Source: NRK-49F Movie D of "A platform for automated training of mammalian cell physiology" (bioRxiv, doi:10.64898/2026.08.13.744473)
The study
The authors build a device that perfuses cultured mammalian cells in microfluidic chambers with timed pulses of chemicals while a moving fluorescence microscope images them repeatedly, either on a fixed schedule or under feedback control.

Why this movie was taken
It is one of four chambers from the feedback experiments, apparently chamber D, run at the same time as chamber C. NRK-49F rat kidney fibroblasts stably express ArcLight, a genetically encoded pH/voltage indicator, shown in greyscale (blue excitation, 10X objective). Normal medium (pH 7-8) flows for 5 min with the controller off. Afterwards, whenever mean cell fluorescence in the latest image is above a preset level, a 30 s pulse of acidic medium (pH 1-2) is given. Images were taken every 20 s, and the paper plots 30 min. The single panel is downsampled to 10% of original size, so about 5.6 µm per pixel if the full frame is kept. No clock, scale bar or pulse marker is visible in the two frames checked.

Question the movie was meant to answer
How does the cells' ArcLight fluorescence behave over time, before and during feedback-controlled delivery of acidic medium?

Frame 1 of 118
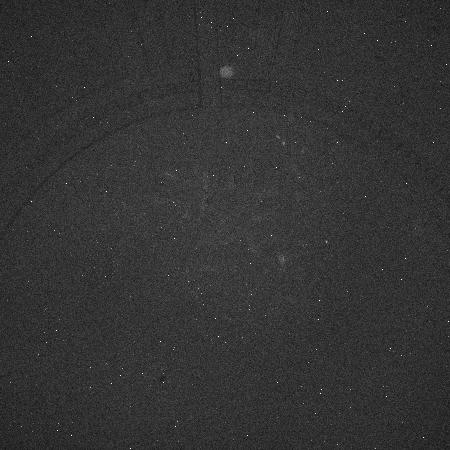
NRK-49F fibroblasts are adherent kidney cells that normally hold a negative membrane potential and a near-neutral cytosol, partly by expelling acid through exchangers such as NHE1. Their ArcLight reporter joins a membrane voltage-sensing domain to a pH-sensitive fluorescent protein on the cytosolic side. From other work, it dims when the membrane depolarises or the protein's surroundings acidify, so brightness alone cannot separate the two. Acidic medium must therefore act across the membrane, probably by proton entry, by CO2 formed from bicarbonate, or by altering channels. The experiment asks whether 30 s acid pulses can repeatedly push the signal down and whether the cells recover between them. At pH 1-2, damage could also mimic or limit a response.

By the protocol, the cells should now be in normal medium with the controller off, giving a baseline. ArcLight is barely above background: faint, wispy patches in the middle of the chamber are probably spread fibroblasts, and the few brighter compact bodies may be rounded cells or debris. The scattered pinpoints are probably camera hot pixels, not cells. One dim frame cannot distinguish weak expression or sparse cells from a reporter already partly quenched; the coming changes will have to tell.

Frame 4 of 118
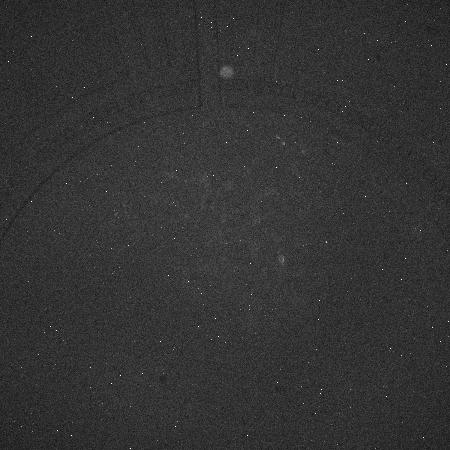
The fibroblasts show no resolvable change in ArcLight over this interval, about one minute at the 20 s imaging schedule and still within the planned normal-medium baseline. The faint patches in the chamber centre waver only as much as neighbouring frames flicker, so there is no sign of a shared depolarisation or cytosolic acidification. That fits cells holding steady voltage and pH while exchangers and channels balance ion leaks, but a signal this close to background could hide small or single-cell responses. It also cannot show whether these cells are healthy.

The compact bodies stay in place under flow, so they are probably attached or lodged. One correction: the largest round body lies beyond the curved chamber edge and looks too broad for a single rounded fibroblast at the estimated scale, so it is probably debris or an optical spot and a poor guide to cell physiology.

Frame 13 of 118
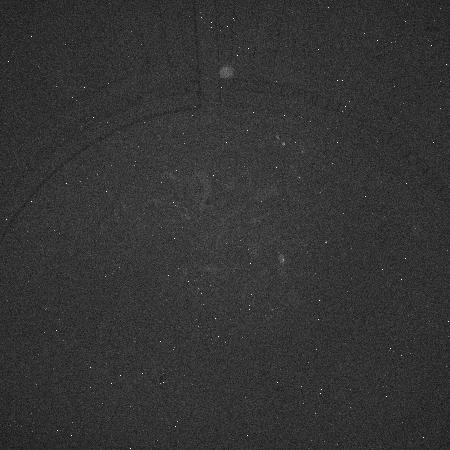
The fibroblasts are still in a steady baseline. About four minutes in at the 20 s schedule, and before the planned start of feedback, ArcLight shows no sustained rise or fall. The faint curved strands in the chamber centre look a little clearer now, but they fade and reappear between neighbouring images, so this is not evidence of hyperpolarisation or alkalinisation. Because they return in the same places, they are more likely attached, spread cells than random noise, which strengthens the earlier reading.

The lack of progressive dimming also argues against strong bleaching or a slow acid load under normal medium, although a small drift would be lost in this weak signal. Resting cells probably hold this level by balancing proton leak and metabolic acid with export, and ion leak with pumping. A later drop shared by these strands, followed by recovery, would be the useful sign of an acid response.

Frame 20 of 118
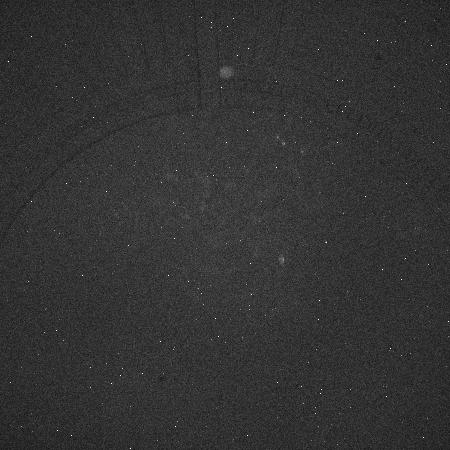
The fibroblasts should now be passing from baseline into feedback control, but they show no acid response yet. At the 20 s schedule this is just over six minutes in, so a first pulse was possible if mean ArcLight exceeded the threshold. If the movie instead spans only the plotted 30 minutes, it is just before five minutes and still baseline.

The central strand, the other spread cells and the lower compact body all stay at their baseline level. Single images vary, but the strand returns to the same strength in the same place, so there is no sign of depolarisation or cytosolic acidification.

If acid has arrived, proton entry may still be too small to see, with buffering and acid export probably limiting the pH change. Equally, no pulse may have been given. A drop held across the next few images would favour a real response, and the cells' return towards baseline would show that it is reversible.

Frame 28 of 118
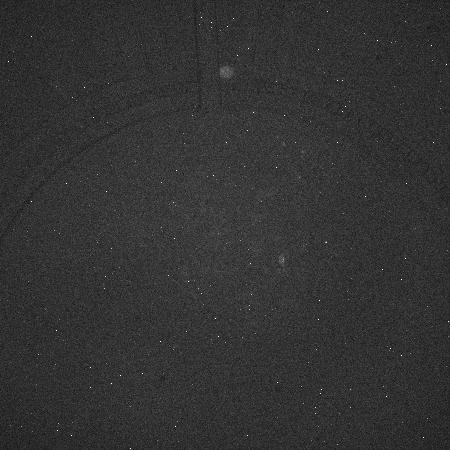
The fibroblasts nearest the chamber's channel opening are now losing ArcLight, the first sign of an acid response. After about two minutes some 6% below baseline, with no clear cause, the small compact bodies near the upper edge fade an image or so before this one. The central strand, still at full strength 20 s ago, then loses more than half its signal in a single image. Spread cells farther into the chamber and the lower compact body have not yet dimmed. That order fits a front of acid entering from the opening side, and a flicker in lighting would not spare the far cells. The large round body outside the chamber also stays bright, and the chamber walls stay as sharp as before.

Feedback should be active by now on either estimate of timing, so acid has probably arrived. Protons entering faster than buffers and exchangers can remove them would protonate the pH-sensitive fluorescent protein and quench it within seconds. Depolarisation could add to the loss, but in other cells 100 mV of it dims ArcLight by only about 30-40% (PMC4242678), less than the strand has lost.

Persistence and later recovery must decide between reversible quenching and damage.

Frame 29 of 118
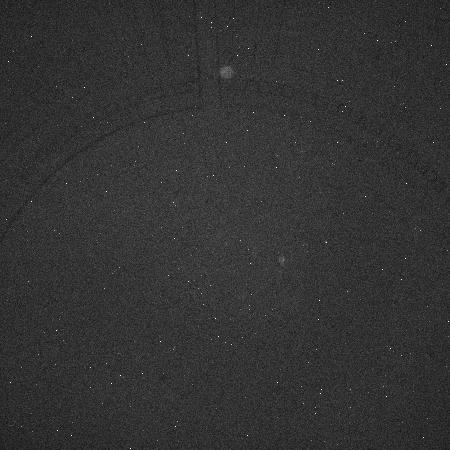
The fall in ArcLight deepens and spreads, so it is a real response and not a one-frame flicker. About 20 s on, the central strand has dropped a little further, the small bodies near the chamber's upper edge have almost merged into background, and the loss has reached the cells farther in: the lower compact body and the spread cells beside it are both down by about a quarter. The large round body outside the chamber barely changes and the chamber walls stay sharp, so weaker illumination or defocus is unlikely.

Because spread cells near the lower body dim late with it, its delay probably reflects where it sits along the flow more than a special resistance to acid. Protons are probably still entering the cytosol faster than buffers and exchangers such as NHE1 can clear them, with depolarisation possibly adding. Nothing here yet separates reversible quenching from acid damage. Recovery of the strands in their old places would show that these cells, and their reporter, survived.

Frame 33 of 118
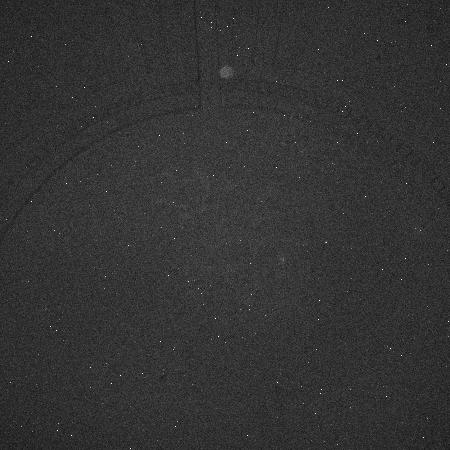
The fibroblasts reach their lowest ArcLight and are already recovering by this image. Their mean bottoms out about 40 s after the first clear loss, at roughly half of baseline, and in this image is more than a third of the way back. The central strand turns first: it starts to brighten about 40 s ago and has regained more than half of what it lost. The lower compact body keeps fading for an image or two after the strand turns, to about 40% of its baseline, and has only begun to return. The cells that dimmed first thus recover first, which fits a bolus of acid washing through the chamber.

Each place stays near its minimum for about a minute, not much longer than a 30 s pulse, so a single pulse with some washout could account for it. As normal medium returns, buffers and exporters such as NHE1 probably lower the proton load, with repolarisation possibly adding. Below threshold, the controller should withhold acid, giving them time. So prompt a return in the same place favours reversible quenching over wholesale damage.

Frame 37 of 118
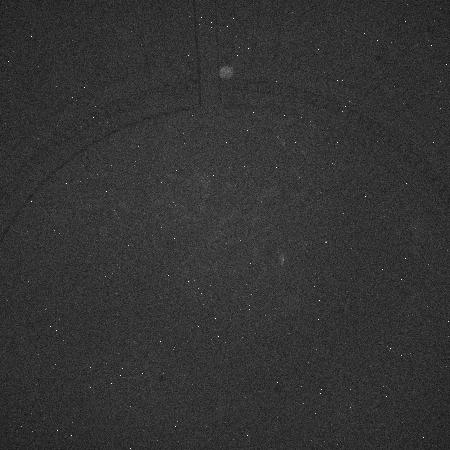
The fibroblasts keep regaining ArcLight, which favours reversible quenching over wholesale damage. The central strands lead: over these 80 s they rise to nearly nine-tenths of baseline in their old places. The lower compact body follows, from about half to more than three-quarters of baseline, while the small bodies near the chamber's upper edge are only partly back. The large round body outside the chamber hardly changes and the chamber edge is no sharper, so neither illumination nor better focus explains the gain.

If acid caused the drop, the returning normal medium has probably removed the inward proton load, letting buffers and exporters such as NHE1 raise cytosolic pH and the fluorescent protein lose its extra protons. Repolarisation could add to this. The lower body's return argues against it being a dying cell losing reporter, though a leaky cell could also brighten passively as acid washes out.

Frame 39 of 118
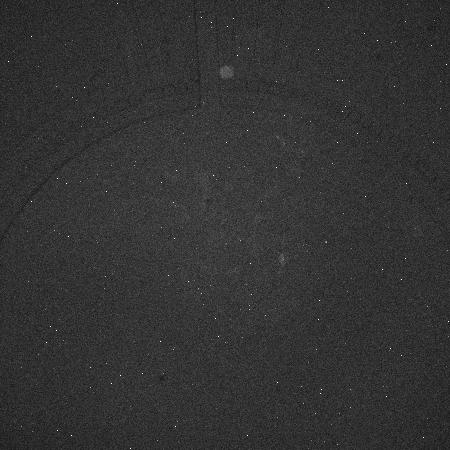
The fibroblasts continue to regain ArcLight, now slowly, over about 40 s. The lower compact body rises to roughly nine-tenths of its baseline, the central strand is close to its own, and the paired small bodies near the chamber's upper edge reappear faintly in their old places. The large round body outside the chamber does not brighten, so stronger illumination is unlikely to explain this.

Recovery has taken about three minutes from the lowest point, whereas the spread cells lost their signal over about a minute and the central strand within an image or two. If acid caused the loss, that asymmetry would fit a fast proton load followed by slower washout and export through carriers such as NHE1, with repolarisation possibly contributing. The return of several bodies in place strengthens the case for reversible quenching and shows they were not swept away. It does not prove active pH regulation, because passive proton loss could look the same. Once the mean passes threshold, another pulse should follow, but no new drop is visible yet.

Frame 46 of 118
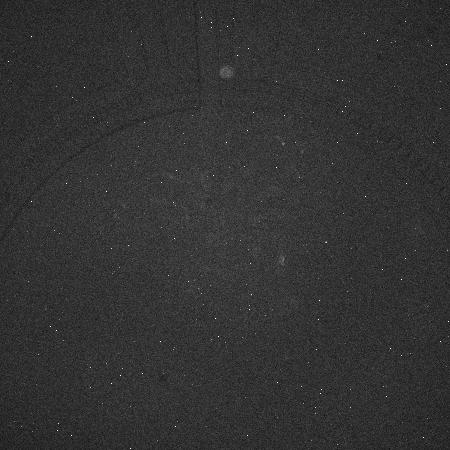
The fibroblasts have mostly stopped regaining ArcLight and hold a partly recovered level, with no new shared drop over about 140 s. The spread cells sit at nearly nine-tenths of their baseline and the central strand is about as close. The lower compact body also holds a little below where it began, and the paired bodies near the chamber's upper edge remain weaker. Image-to-image changes are no larger than ordinary flicker.

A plateau like this could mean that proton export and passive loss now balance residual acid entry at a lower cytosolic pH, or that voltage is only partly restored. Damage to some of the cells could also cap recovery. Bleaching is a poorer explanation, because the deficit appeared across the acid response and is not growing during the plateau. If mean ArcLight is still below threshold, the controller should be withholding acid. Alternatively, further pulses could be checking the rise, but without a pulse marker a controller-held level cannot be told from the cells' own steady state.

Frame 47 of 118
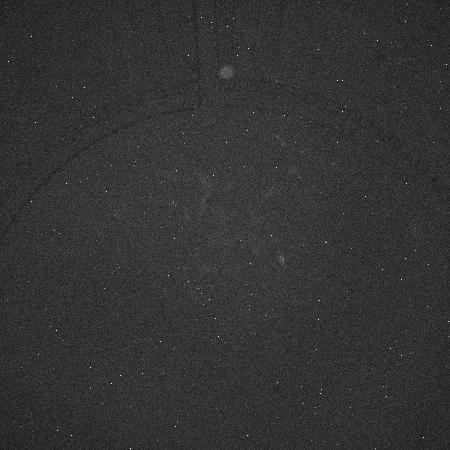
The fibroblasts show no real change in ArcLight about 20 s on. A thin central strand stands out better than in the previous image, but the spread cells as a group, the lower compact body and the paired bodies near the chamber's upper edge all stay at their plateau, so this is ordinary flicker and gives no evidence of rising cytosolic pH or repolarisation.

The strand's visibility does show that at least some spread cells kept their reporter through the first acid response and can still fluoresce near their former level. Proton export, passive loss and residual entry probably remain in balance, with voltage also steady. There is no sign of new quenching.

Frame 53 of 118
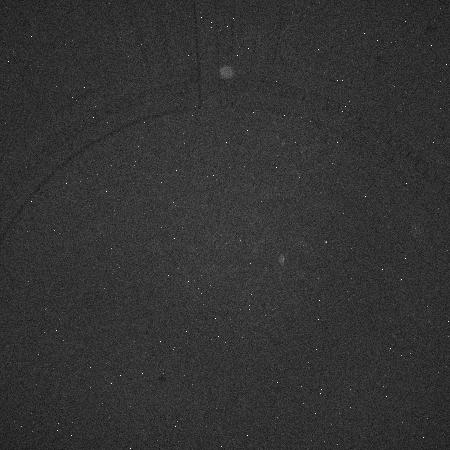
The spread fibroblasts hold their plateau for about another 80-100 s and then begin a second acid response. The central strand stays near its recovered strength, sags slightly in the previous image, then loses about two-thirds of its signal in this one. The paired bodies near the chamber's upper edge fade in the same image. The spread cells as a whole are about a quarter below their plateau, because those farther from the channel opening have barely dimmed, and neither has the lower compact body. The large round body outside the chamber is unchanged and the chamber walls are as sharp as before, so weaker illumination or defocus is unlikely.

The near-to-far order repeats the first fall and again fits acid arriving from the opening side, with new protons quenching the reporter and depolarisation perhaps adding. Feedback should deliver a pulse when the mean exceeds threshold, but the signal was flat beforehand, with no steady climb. It may have been hovering near the threshold until ordinary fluctuation crossed it; that is a guess without the controller's record. The deepest loss rests on one image, so it must persist to count as a second response.

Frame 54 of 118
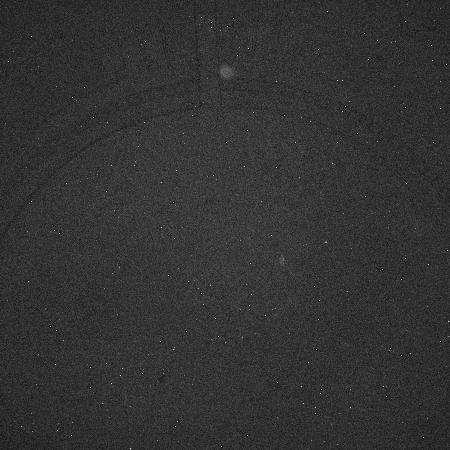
The fibroblasts dim further and the loss spreads, so this is a second acid response and not flicker. About 20 s on, the central strand is almost entirely quenched, deeper than in the first fall, and the paired bodies near the chamber's upper edge have not returned. The lower compact body, which had barely dimmed, now falls by more than a quarter, together with the spread cells around it. The large round body outside the chamber keeps its signal and the chamber edge is at least as sharp, so neither illumination nor defocus explains the loss.

Cells near the channel opening dimming first, and those farther in following by about 30-40 s, repeats the first fall. Because spread cells and the lower body both follow this order, late acid arrival is a better explanation than slow proton uptake by a rounded cell. The strand's near-total loss is more than depolarisation alone is known to produce, so proton quenching is probably the main cause. Whether the cells recover as well this time is still open.

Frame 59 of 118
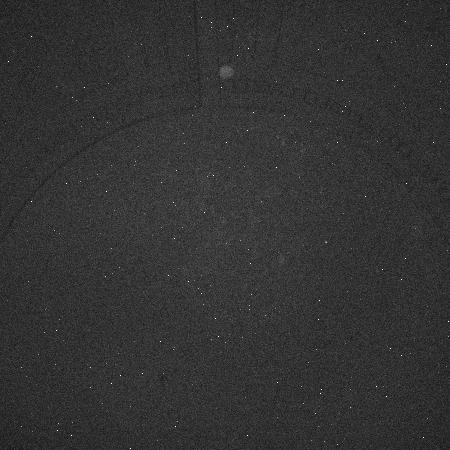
The fibroblasts pass their lowest ArcLight and recover for much of this 100 s interval, so the second acid response is also reversible. The spread cells stay at their minimum for only an image or so, at a little under half of baseline, and by this image are a bit over halfway back to their earlier plateau. The central strand starts to return within 20-40 s and regains most of its signal in the last two images. The lower compact body lags again: it keeps fading to about a third of baseline some 40 s in and has only just begun to return. The large round body outside the chamber stays steady, so brighter illumination is unlikely.

As in the first fall, the cells quenched first recover first, which fits a short bolus of acid washing through. Local dimming then need not last much beyond one 30 s pulse plus washout. Proton export by carriers such as NHE1, with voltage possibly contributing, probably sets part of the return. The cells have kept their ability to restore the signal after two acid loads, although passive proton loss would look similar.

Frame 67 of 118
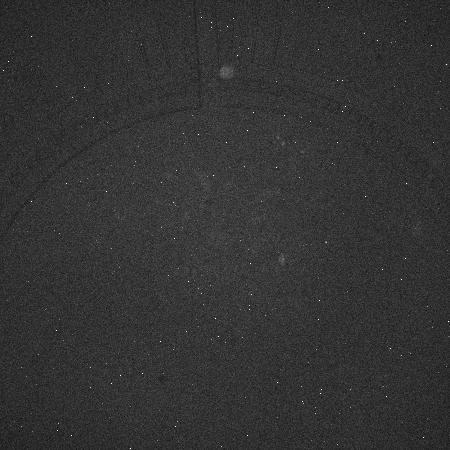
The fibroblasts finish recovering from the second fall, so their ArcLight loss is again largely reversible. The central strand is back near its earlier plateau within about a minute of the last note. The lower compact body brightens more slowly through most of this 160 s interval, to more than four-fifths of its baseline, and the paired bodies near the chamber's upper edge return slightly after the strand. The large round body outside the chamber is unchanged, so illumination is not the cause.

If acid caused both falls, the cells have now twice shed enough protons to relieve the quenching, by export, passive loss or both, with repolarisation possibly helping. The second recovery takes a similar few minutes to the first, so there is no obvious sign that acid handling is failing. The spread cells settle at about four-fifths of their original level, so a small lasting loss remains. There is no third shared drop yet; the mean may still be below threshold.

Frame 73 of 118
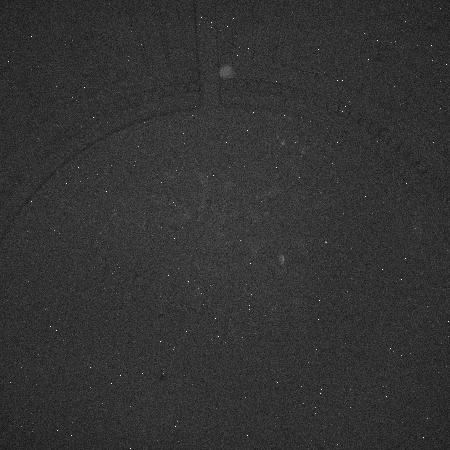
The fibroblasts hold their recovered ArcLight level for about two minutes, with no third acid response. The central strand stays visible in its old place, the lower compact body remains clear throughout, and the paired bodies near the chamber's upper edge persist. A steady level after the second fall suggests that proton removal and residual entry are roughly in balance again, with voltage also settled, though active export and passive loss still look alike.

The strand is slightly weaker in the latest image, but by no more than it varies from image to image, and the spread cells as a group do not dim with it. Both falls began with the strand losing more than half its signal in one image, so this is not the start of a new proton load.

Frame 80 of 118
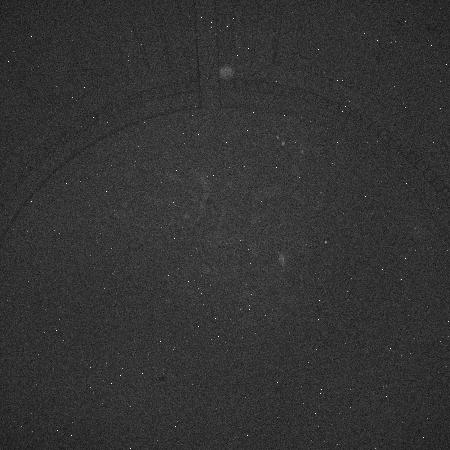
The fibroblasts hold their recovered ArcLight level and may gain slightly over about 140 s, so no third acid response has begun. The spread cells as a group end a few per cent brighter than in the previous two minutes, and the lower compact body also edges up. The central strand and the paired bodies near the chamber's upper edge waver independently from image to image but keep their places, which fits noise in dim cells better than a shared change in pH.

This plateau has now lasted at least as long as the one before the second fall. The cells are probably keeping cytosolic pH steady, with buffering and proton removal matching residual entry and with voltage stable. If the mean is still below threshold, the controller should be withholding acid. Pulses too weak in effect to see remain possible.

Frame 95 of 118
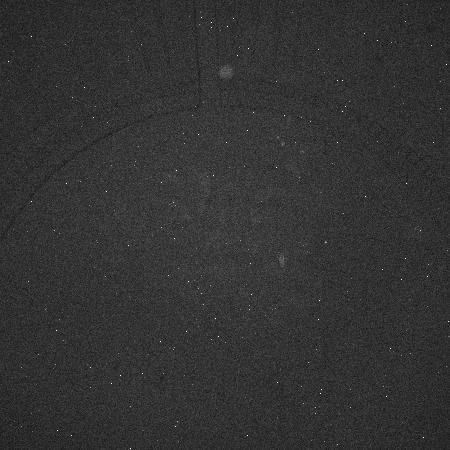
The fibroblasts hold their recovered ArcLight level for about five more minutes, with no third acid response. The spread cells stay at nearly nine-tenths of their original signal with no trend, the central strand keeps its place and strength, and the lower compact body is perhaps slightly fuller, close to its own baseline. A fall like either of the earlier ones would stand far outside this flicker.

About 14 minutes have passed since the second fall, against roughly 8 between the first two, so the cells are not following a regular cycle of acid load and recovery. Probably cytosolic pH and voltage have settled with the mean just below threshold, where lasting partial acidification or loss of some reporter could keep it. Pulses may also be arriving that the cells now buffer or export better, but nothing here shows such adaptation. The steady signal argues against progressive acid damage, at least in the cells bright enough to follow.

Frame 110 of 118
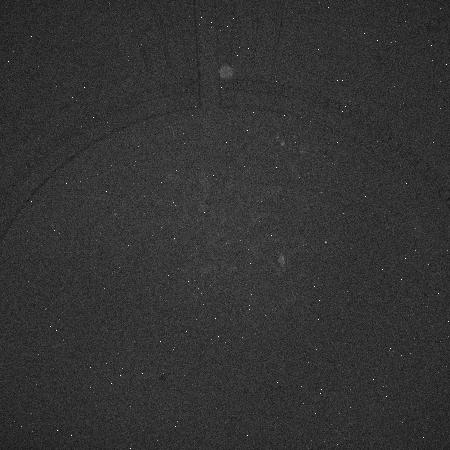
The fibroblasts hold their ArcLight level for about five more minutes, with no third acid response. The central strand stays faint but keeps its old place, and the lower compact body and the paired bodies near the chamber's upper edge persist with only small flicker. Both earlier falls lasted a minute or more and reached all of these structures, so a similar one would probably have shown.

About 19 minutes have now passed since the second fall began. The cells have probably settled at a stable voltage and cytosolic pH, with proton removal matching any residual entry, and the lack of decline argues against delayed acid damage or strong bleaching in the brightest bodies.

Why no new fall follows is still unclear. The mean may sit just below threshold, the cells may be resisting pulses better, or acid may no longer be reaching this chamber. The last would need no change in the cells, and without a pulse record these cannot be separated.

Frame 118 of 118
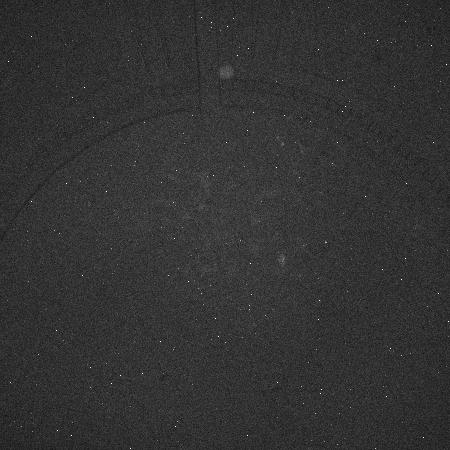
The fibroblasts end the movie still holding their recovered ArcLight level, with no third acid response in the last 160 s or so. The central strand, the paired bodies near the chamber's upper edge and the lower compact body stay in place at about the same strength, so there is no late rise in cytosolic pH or repolarisation either.

Over the whole movie, the cells dimmed together twice, fast, and recovered over minutes. That pattern fits rapid proton loading and quenching of the reporter, then slower washout and proton removal, with voltage possibly contributing. The spread cells end about 10-20% below their original level, a deficit that appeared across the falls and then stayed constant, so it looks more like partial lasting acidification, injury or reporter loss than steady bleaching. About 22 minutes without another fall suggests stable pH and voltage, and the lasting signal argues against wholesale acid damage. It does not prove that the cells learned to resist acid: without pulse records, fewer pulses or failed delivery would look the same.

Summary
NRK-49F fibroblasts carry ArcLight in the membrane, with its pH-sensitive fluorescent protein facing the cytosol. From other work, it dims on acidification or depolarisation, so its signal reflects proton load and voltage together. Times assume 20 s per image; if the movie spans only 30 min, multiply by about 0.77.

The cells held a weak, steady baseline until about 9 min (frame 28). The bodies and strands near the chamber's channel opening then dimmed first and cells farther in followed over about 40 s. The spread cells lost roughly half their signal on average, bottomed at about 10 min (frame 30), and returned to nearly nine-tenths of baseline by 12-13 min. A second fall began at about 17 min (frame 53), was deepest at 18 min, and had mostly recovered by 20-22 min. The cells then held that level until the end, about 39 min. Acid probably loaded the cytosol with protons faster than washout and export cleared them, but neither pulses nor pH were shown.

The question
The movie answers partly. ArcLight stayed at baseline during the planned normal-medium period (frames 1-13). With feedback presumably active, it fell twice (lowest at frames 30-32 and 54-56) and returned each time (by 39 and 67), then stayed steady (73-118). Illumination and focus were too constant to explain this. The central strand lost over 70% and then over 90% of its signal, more than the 30-40% that 100 mV of depolarisation causes in other cells (PMC4242678), so reversible acid quenching probably dominates. The paper's other three NRK-49F chambers show similar falls at different times: two in B and C, five in A. That fits separate control of each chamber. Without pulse times or the threshold, the movie cannot show which changes the controller caused, whether the last plateau was controlled, or whether the cells adapted.

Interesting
1. Dimming swept inward from the channel opening in both falls, and recovery followed the same order. The lower compact body lagged, but so did spread cells near it, so late acid arrival is likelier than slow uptake by a rounded cell. Similar gradients appear in the other chambers. Confidence is high in the order and moderate in the cause. A flow dye imaged with a ratiometric pH sensor would separate delivery from uptake.

2. ArcLight fell faster than it recovered: about a minute across the chamber, and 20-40 s in any one place, against two to three minutes. Protons may enter quickly and leave slowly through NHE1 or passive routes, or acid may wash out slowly. Confidence is high in the asymmetry. Comparing recovery with and without an NHE1 inhibitor, while tracking medium pH, would test this; clamping voltage would isolate the pH component.

3. No third fall appeared in about 22 min after the second began, and the spread cells ended 10-20% below baseline. The deficit appeared across the falls and then stayed flat, and the other chambers also settled lower, which argues against steady bleaching. Lasting partial acidification, injury or reporter loss could hold the mean below threshold; missed pulses or adaptation are alternatives. Confidence is high in the plateau and moderate in the incomplete recovery. Pulse logs, no-acid controls, a viability dye and fixed test pulses would help separate these.

